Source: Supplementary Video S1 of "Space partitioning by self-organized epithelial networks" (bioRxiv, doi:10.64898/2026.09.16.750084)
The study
The authors place human epithelial cells on a layer of Matrigel, without mesenchymal cells, film them for days to weeks, and use image analysis and actomyosin inhibitors to study how the cells arrange themselves.

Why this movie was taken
It is part of the basic description of the quasi-two-dimensional culture. The cells are HPDE (immortalized human pancreatic duct epithelial cells), seeded at low and spatially uneven density at the Matrigel-medium interface; no inhibitor is mentioned. Single greyscale panel. The images look like label-free phase reconstructions from the authors' lensless holographic microscope, though the caption does not name the method; if so, brightness reports optical path difference (more or denser material is brighter), not a fluorescent marker. The printed clock runs from 0 h to 201 h over 61 frames, about 3.4 h apart if evenly spaced; whether 0 h is the moment of seeding is not stated. Scale bar 0.5 mm, so the field is roughly 3.8 by 2.8 mm.

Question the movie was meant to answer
How do sparsely and unevenly seeded cells arrange themselves over time, and does this differ between parts of the field?

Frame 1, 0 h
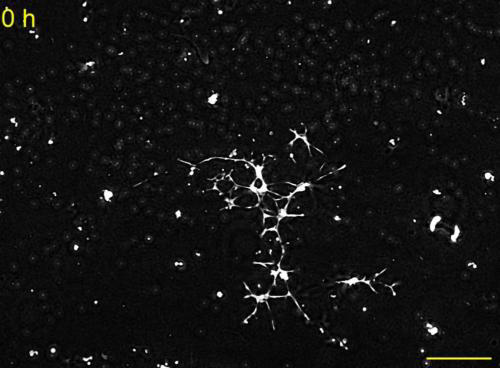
The system is a sparse population of human pancreatic duct cells on a soft, laminin-rich basement-membrane gel, with no mesenchyme to guide them. In the duct, such cells form a continuous polarised tube lining. Here they must find each other. On Matrigel-collagen gels, airway smooth-muscle cells need actomyosin and integrin β1 to migrate toward each other and N-cadherin to hold their branches together [PMC9424768]; I assume that these epithelial cells use comparable machinery. Because the gel yields, traction could also carry a cue between neighbours. The experiment asks whether local density decides what the cells build, and how that structure changes as they move, pull and divide.

The cells have already organised unevenly. In the central, presumably denser patch, they have joined into a branched network about 1.4 mm tall, with thin cords, probably only one or a few cells wide, meeting at thicker nodes and enclosing several small open loops. Free-ending branches suggest that it is still extending or searching for partners. Two smaller branched groups lie nearby, unconnected, while most of the surrounding cells remain rounded singles or compact clumps, some possibly dead. Such an elaborate network suggests that 0 h falls some time after seeding. A single frame cannot show whether cords arose by migration, elongation or traction.

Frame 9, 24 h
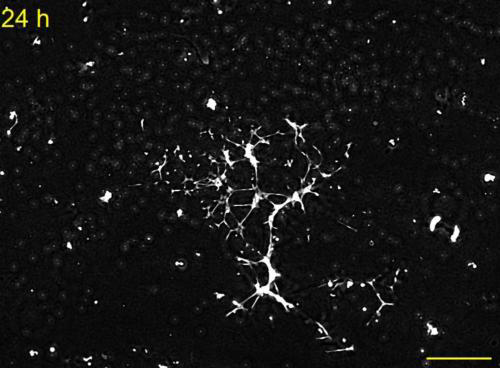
The network is a dynamic tissue, continually remade by cells that pull, migrate and change partners. Along the central stem, cells close the small side loops present in the first 9 h and gather into fewer, thicker cords by 21-24 h. This coarsening probably reflects actomyosin tension shortening cords while cadherin contacts zip neighbours together.

The upper-left edge does the opposite: the long initial arm is lost within about 3 h, and short strands and separate cells spread outward, with new loops forming behind them. Cell division may contribute, but dispersal from the cords could also supply these cells. The separate upper group sends strands toward the right arm and appears linked to the network by 24 h, whereas the lower-right group stretches until 15 h and has broken into a row of largely separate, rounded cells by 18 h. The lower leg also extends, reaching its outermost cells by 21 h, then loses continuity with them by 24 h, so contacts are reversible.

Most isolated clumps barely move, suggesting that they are inactive or dead, or that sustained remodelling needs neighbours.

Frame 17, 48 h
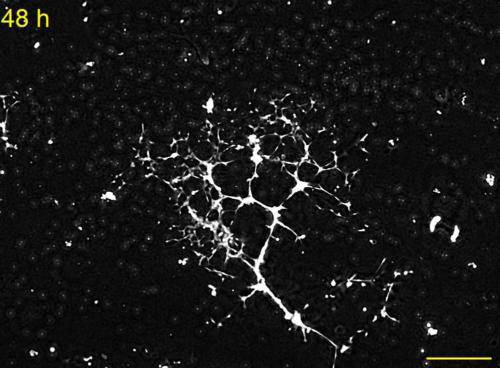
The network is both growing at its margins and coarsening at its core. On the left and top, many short, branched cells link into a fine mesh of small loops that keep changing. Inward, cells gather into fewer, straighter cords that meet at thick nodes around large openings. This suggests a maturation gradient, with tension and adhesion probably merging new mesh into cords. The added cell material favours proliferation, though spreading contributes and divisions are not resolved.

The central stem thins and parts around 33-36 h, reconnects by 39 h and is a stout cord by 45 h. Neither side recoils obviously, so cells probably slid apart rather than snapping under high tension, although sampling could miss a quick recoil. Just below, two parallel strands draw together until only a slit separates them at 45 h, and they have merged almost completely by 48 h, consistent with zipping.

The lower leg lengthens and builds a node, while its left side branch fragments. The sparse lower-right group keeps breaking and rejoining without thickening, supporting a role for local density.

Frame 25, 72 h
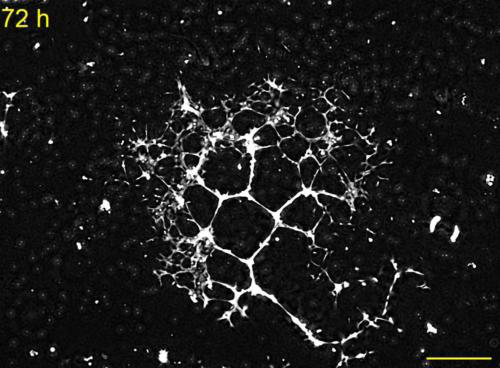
The cells now form a polygonal network, probably under tension, at the core while recruiting more tissue at its edge. Around the central opening, cells of the inner left mesh gather into a continuous cord by about 60 h and then into a thick node by 69 h. The opening widens from roughly 0.35 to 0.5 mm, and its cords straighten between mostly three-way junctions. That geometry is expected if contractile cords balance their pulls, though the movie does not measure force. The upper vertical cord breaks up into a row of separate cells at 60 h, is nearly rejoined by 63 h and is continuous by 66 h. The nodes at its ends hardly move meanwhile, so cells probably withdrew and then refilled the track.

New loops also form: the right-hand free branch extends and closes onto its neighbour by 72 h. The lower leg links to the sparse lower-right group around 57 h, loosens and rejoins by 69-72 h, ending that group's isolation.

The compact upper-left clump sends out protrusions and joins the mesh, so at least some clumps I suspected were inactive were viable and perhaps needed neighbours. Remote ones remain still.

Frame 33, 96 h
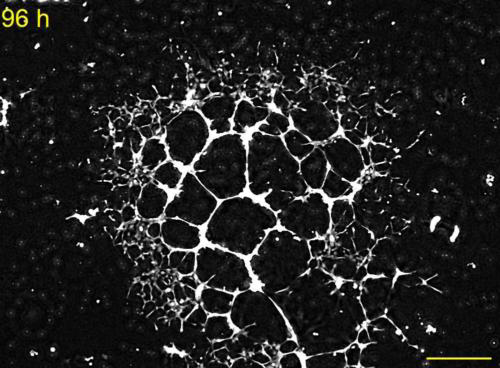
The network matures as an outward-moving wave. Rim cells that formed fine mesh at 72 h gather into thick cords along the upper-left flank by 84-96 h, and one loop there widens from roughly 0.25 to 0.35 mm. Beyond them, new short cells and small loops occupy ground about 0.2 mm farther out. Maturity thus appears to follow time since local settlement, with tension and adhesion merging small loops. The expanding margin and heavier cords favour proliferation, though divisions are unresolved.

The central opening keeps a similar width, but its surroundings still change: the diagonal cord to its right thins, then opens between 93 and 96 h, merging two loops and leaving spiky free ends. Elsewhere, right-hand branches close new loops, joining the lower-right group through a second route. At the lower edge of the field, scattered short cells appear by 78 h in empty ground ahead of the visible rim and, by 90 h, form a mesh joined to the lower leg. They probably come from the part of the network just outside the field.

The left outlying clump spreads and moves by 81 h while apparently unconnected, and a clump at the lower left sends out protrusions at about the same time. Direct contact is therefore not required for activation; nearby cells could still act through matrix or soluble cues.

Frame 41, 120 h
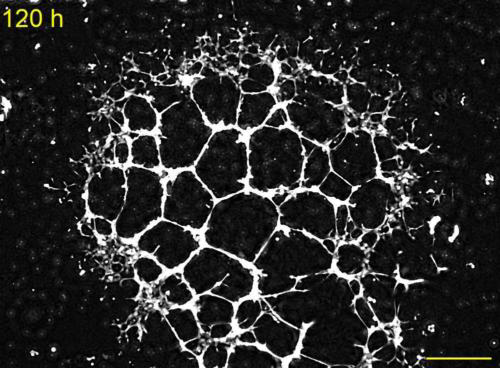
The network coarsens by shrinking small loops shut, and thin cords also fail so that neighbouring loops merge, though many of these breaks are repaired within hours. Left of the central opening, cells around one small loop draw together between 96 and 120 h until it all but disappears into a thickened node, probably by contraction and cadherin zipping. On the upper-left flank, a cord thins from about 108 h and parts between 117 and 120 h, leaving a free end. Nearby junctions barely shift, so cells probably drained from this cord before it parted. The lower leg likewise thins to fine strands beside a stout stub.

Repair can be quick. The gap right of the central opening, open at 96 h, is bridged by 99 h and then becomes a stout cord. The cord just inside the upper-left flank is parted at 117 h but whole again at 120 h, and branches reaching across the space below and right of the opening meet the lower stem by 117 h. Such speed favours migration of existing cells over division.

The maturation wave continues. Lower-left mesh condenses into heavy cords with finer mesh outside, and the left outlying clump becomes part of the rim by 117 h. The two compact bodies on the right stay inert as the network approaches, weakening the idea that proximity alone activates cells.

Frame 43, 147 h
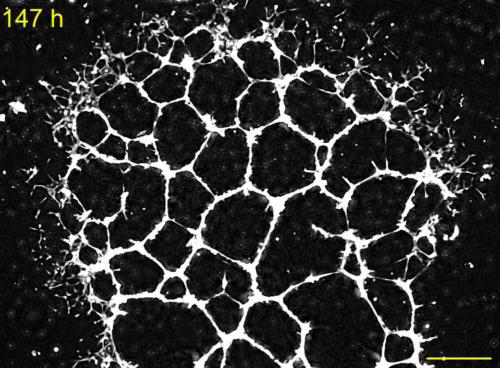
The network continues to break and repair while its maturation wave moves outward, so cells exchange partners without losing overall connectivity. The upper-left cord that had parted by 120 h has rejoined by 123 h, so that break was temporary, and the thin bridge from the lower stem toward the right thickens into a stout cord.

Right of the central opening, a cord parts by 123 h. No images cover the next 24 h, so the order and speed of the later changes are unknown. By 147 h, the parted cord's former partner runs nearly straight, as expected if a sideways pull on a tensile cord is lost. The detached stub persists with little retraction, so matrix adhesion probably holds it. A left cord that was thin at 123 h is also parted at 147 h, merging two loops, while small loops farther right have collapsed to one tiny loop.

Lower-left mesh has condensed into thick cords, and fresh mesh extends roughly 0.25 mm beyond the 123 h rim, favouring continued proliferation plus spreading. Network cells now reach the inner of the two right-hand bodies, but whether it joined actively or was overrun is unclear.

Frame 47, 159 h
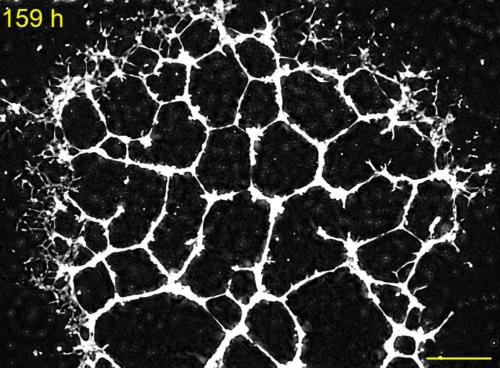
The network's interior loses more links than it restores, and this probably reflects cells being redistributed along contractile cords. Below and left of the central opening, cells bordering a three-sided loop draw together steadily and fuse into a thick node by 159 h. A small loop right of centre likewise zips almost shut. This resembles the loss of small cells in a coarsening foam, but here contraction and adhesion would do the work, not gas exchange.

Thin cords fail instead. One left of the central opening is gone by 150 h, and the cord beneath the opening by 153 h, joining the opening to the loop below; the remaining left-hand border then straightens, consistent with tension. A thin link above the right-hand node also parts by 153 h. The parted left cord reconnects by 150 h, thins, and breaks again by 159 h, stranding a small cell cluster, so repair can be short-lived. The cord running to the right-hand node from the lower stem opens by 150 h and is stout again by 156 h.

At the upper-left rim, mesh condenses around a widening loop. The compact clump outside it now extends strands toward the rim, so at least this one was viable. On the right, network cells reach the outer compact body, which is no longer separable from them by 159 h; it may have joined or been overrun.

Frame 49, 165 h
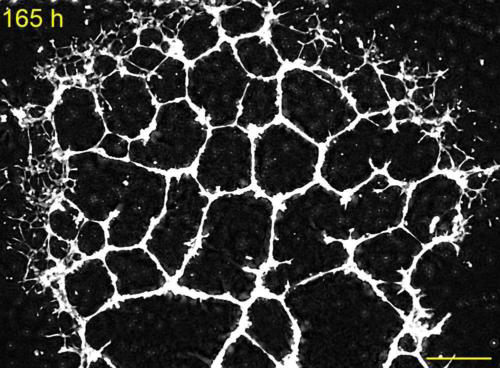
The network is coarsening by both of its routes at once, while younger tissue at the rim repairs itself quickly. Beside the lower end of the central stem, the lower border of a small triangular loop, already thin at 159 h, is gone by 162 h, so the loop merges with the large one beneath it. The upper border survives, straightens and is refilled to a stout cord by 165 h, so cells may have moved into it from the failed one. At the lower right, by contrast, cells draw small loops shut into a thick node, as expected if tension and cadherin zipping merge neighbouring borders. Near the top, a thin cord parts at its upper end between 162 and 165 h, merging two loops; its stub stays extended, again suggesting that matrix adhesion holds it.

Cells also appear to shift along intact cords: the long oblique cord above and left of the central opening thins from about 40 to 25 µm without clearly breaking, probably because cells drain toward its junctions.

At the upper-left rim, a connection opens by 162 h and is bridged again by 165 h, perhaps because nearby motile cells are plentiful. Rim cells now link to the outlying clump through small loops, and fresh mesh fills the left margin below it, extending the wave.

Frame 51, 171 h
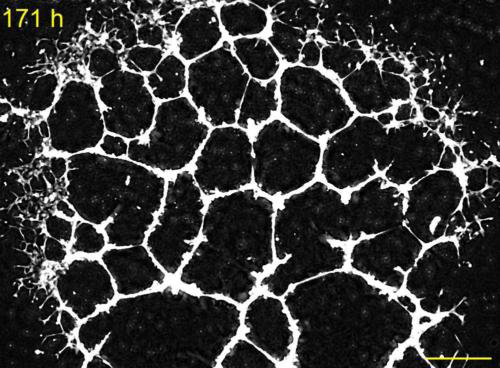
The network is losing a junction on the right because its cords appear to empty of cells, while neighbouring cords merge. The vertical cord feeding this three-way junction thins by 168 h and parts just above it by 171 h, and the left-hand cord tapers to a faint strand. The remaining junction cells hardly move and the upper stub stays extended. This favours cells withdrawing toward thicker nodes over a snap under high tension, with matrix adhesion probably holding the remnants.

Just below, two converging cords zip together from their upper end, reducing a narrow triangular loop to a small hole within 6 h, as expected if contraction and cadherin contacts pull borders together.

The cord near the top that I described as parted is bridged by 168 h and runs as a thin, straight strand by 171 h, so that loop merger was temporary. The upper central stem thins midway but has not clearly broken. At the upper-right rim, mesh condenses into a more continuous border, continuing the maturation wave.

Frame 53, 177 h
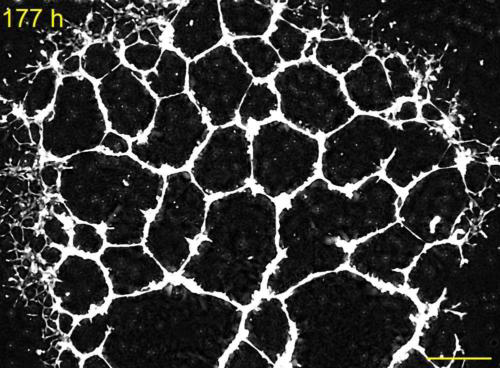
The network rescues the failing right-hand junction, so my prediction that it was being lost was premature. The cord on its left regains thickness by 174 h while the gap above is still open, and by 177 h cells bridge to the upper stub, restoring continuity. The strand on the junction's lower right remains thin. Cells probably moved back along the thinned cords, perhaps using remnant strands as tracks, so thinning is not a commitment to breakage. The upper central stem also stays intact.

Zipping continues nearby. At the lower right, cells close the remaining small hole into one solid cord, and near the top, two converging cords merge at a junction above a shrinking three-sided loop. The lower central stem absorbs its side spur into a smoother cord, as expected if tension straightens it.

At the left rim, mesh resolves into small, defined loops and stouter cords, while the top and left loops shift slightly outward. Outward pull from the rim, or crowding by proliferating cells, could explain this.

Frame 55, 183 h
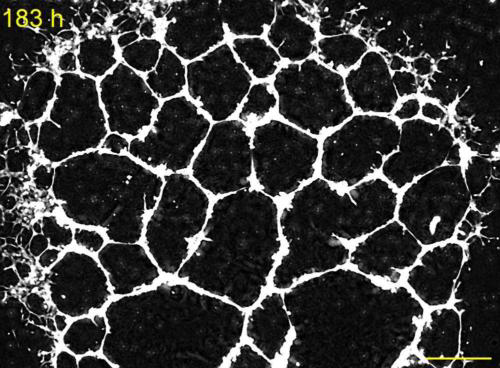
The network is now rebuilding connections faster than it loses them, so coarsening is not one-way. On the right, the long-lived free branch reaches the cord above by 183 h through a thin strand, dividing one large loop into two. Farther down that margin, spurs free at 177 h extend and close new loops, and a spur at the lower left does the same. Protrusive cells probably lead these bridges, though single cells are not resolved.

Weak links differ in how far they are reinforced: a fine cord at the upper left becomes stout within 3 h, whereas the strand below the rescued right-hand junction stays intact but slender, under about 20 µm wide. The speed of the first favours cells moving in from neighbouring cords over division. Conversely, the right-hand cord of the small loop beside the lower central stem thins near its upper end, as if cells were draining from it.

At the left rim, fine mesh condenses into dense masses while the adjoining loop's wall thins and shifts outward, consistent with contraction of the rim pulling on its neighbour.

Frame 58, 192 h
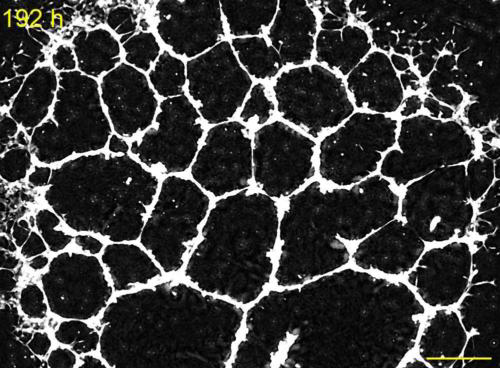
The network swings back toward coarsening, so the net rebuilding I described at 183 h was temporary. Beside the lower central stem, cells lose the small loop's lower crosspiece by 186 h, then its thinned right-hand cord parts by 189 h. The loop merges with the large one beside it, leaving a dense stub whose tip draws back about 40 µm by 192 h. So slow a retreat suggests cells withdrawing against adhesion, though a quick initial recoil could fall between frames.

Near the rescued right-hand junction, the lower-right strand grows stout, to about 50 µm, by 189 h yet is almost gone by 192 h, so thickness does not guarantee survival. The nodes at its ends barely shift. Cells probably withdrew into them, although a quick rupture between frames is possible. Meanwhile, the new bridge above thickens into a robust cord, showing that links differ in fate locally.

Interior cells absorb side spurs into smoother cords, consistent with tension and adhesion. At the left rim, mesh opens into clearer, larger loops, while the right rim sends branches farther outward, continuing the maturation wave.

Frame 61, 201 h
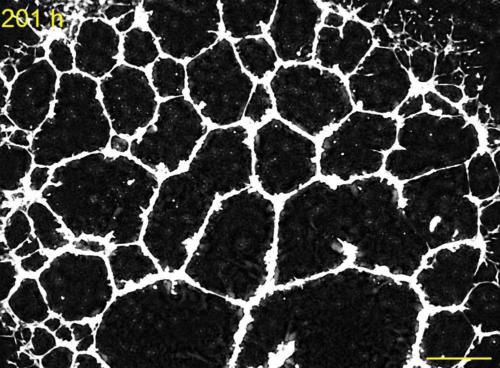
The network's core is still coarsening as its rim matures, so the movie ends without a settled pattern. At the rescued right-hand junction, cells lose the left-hand strand and the remnant of the lower-right one by 195 h, merging the adjoining loops. The hanging stub shortens by 201 h, suggesting contraction or withdrawal along remaining attachments; the rescue at 177 h was therefore only temporary. The dense stub beside the lower central stem also keeps drawing back, by nearly 0.1 mm from 192 to 201 h.

Left of centre, a stout cord thins and parts between 195 and 198 h, joining two more loops. The cord above straightens by 201 h, as expected when a sideways pull is released. Rapid cell withdrawal or rupture could explain this loss. A cord beside the lower central node also thins but still holds.

Along the left rim, dense mesh resolves into defined loops, while upper-right cells gather into a node with radiating cords and fine mesh beyond it. Across the field, large interior loops and small rim loops support a maturation gradient, probably combining local settlement time with tension, adhesion and cell supply.

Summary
HPDE cells on Matrigel build and continually remodel a multicellular network without mesenchyme. Probably, actomyosin tension shortens and straightens cords, cadherins zip them together, and integrins anchor them; this movie tests none of these. In the study's inhibitor film, blebbistatin and Y-27632 cultures formed networks sooner than control and with finer mesh, so contractility seems to favour coarse mesh rather than to be essential for assembly. At 0 h, a branched patch about 1.0 by 1.4 mm lay among isolated cells and clumps. By 24-48 h, its core coarsened while short, branched cells formed fine mesh at its edge. By 72 h, core cords met mostly at three-way junctions around openings about 0.5 mm wide. The left rim advanced about 0.8 mm farther by 159 h, and its mesh repeatedly matured into cords behind it. Covered area rose roughly ninefold, from 2% to 18% of the field, which favours proliferation, but spreading contributes and divisions were not resolved. Throughout, loops disappeared in two ways: small ones closed, and thinned cords parted. Many gaps were bridged again, some within 3 h, but the right-hand junction rescued at 177 h failed by 195 h. At 201 h the network spanned most of the field and was still changing. Nothing was imaged between 123 and 147 h.

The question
The movie answers this partly. It clearly shows that cells arrange themselves differently across the field. The initial patch becomes large polygons with stout cords, the advancing rim is fine mesh, the sparse lower-right group repeatedly fragments until it links to the network by 72 h, and some remote clumps stay compact. Frames at 0, 72, 159 and 201 h show this. Rim mesh later becomes polygonal, so the regions may represent successive stages as well as different densities. In the control of the study's inhibitor film, where cells start evenly spread, cords appear across the whole field and become polygons without an obvious centre-to-rim gradient; this supports uneven seeding as the source of the gradient here. Whether density itself causes the differences remains open: it was not measured, local age and cell supply vary with it, and organisation preceded 0 h. No final stable pattern is reached.

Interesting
1. *Stationary landmark.* The inner right-hand body returns to within about 15 µm of its 0 h position after network cells touch and leave it, and is still there at 201 h. Cells may slide over the gel with little lasting bulk drag. Confidence is low to moderate, since the body's depth and attachment are unknown. Test: track beads embedded in the Matrigel.

2. *Cord loss with slow withdrawal.* Cords part, some stout ones within about 3-6 h, while nearby nodes barely shift. Some stubs persist; one beside the lower stem drew back only about 0.12 mm in 12 h. Yet neighbouring cords straighten. Cells may withdraw from cords that carry tension but are anchored to matrix. Confidence is moderate for the pattern, low for the mechanism. Test: minute-scale imaging with nuclear labels, laser cutting and integrin blockade.

3. *Selective awakening.* The left clump spread by 81 h without apparent contact, whereas the two right-hand bodies stayed still until network cells reached them. The outer one then merged with the network by 159 h, while the inner one never changed lastingly. Soluble or matrix cues may activate viable clumps, or the inert ones may be dead. Confidence is low. Test: viability dyes, conditioned medium and clumps placed at set distances.

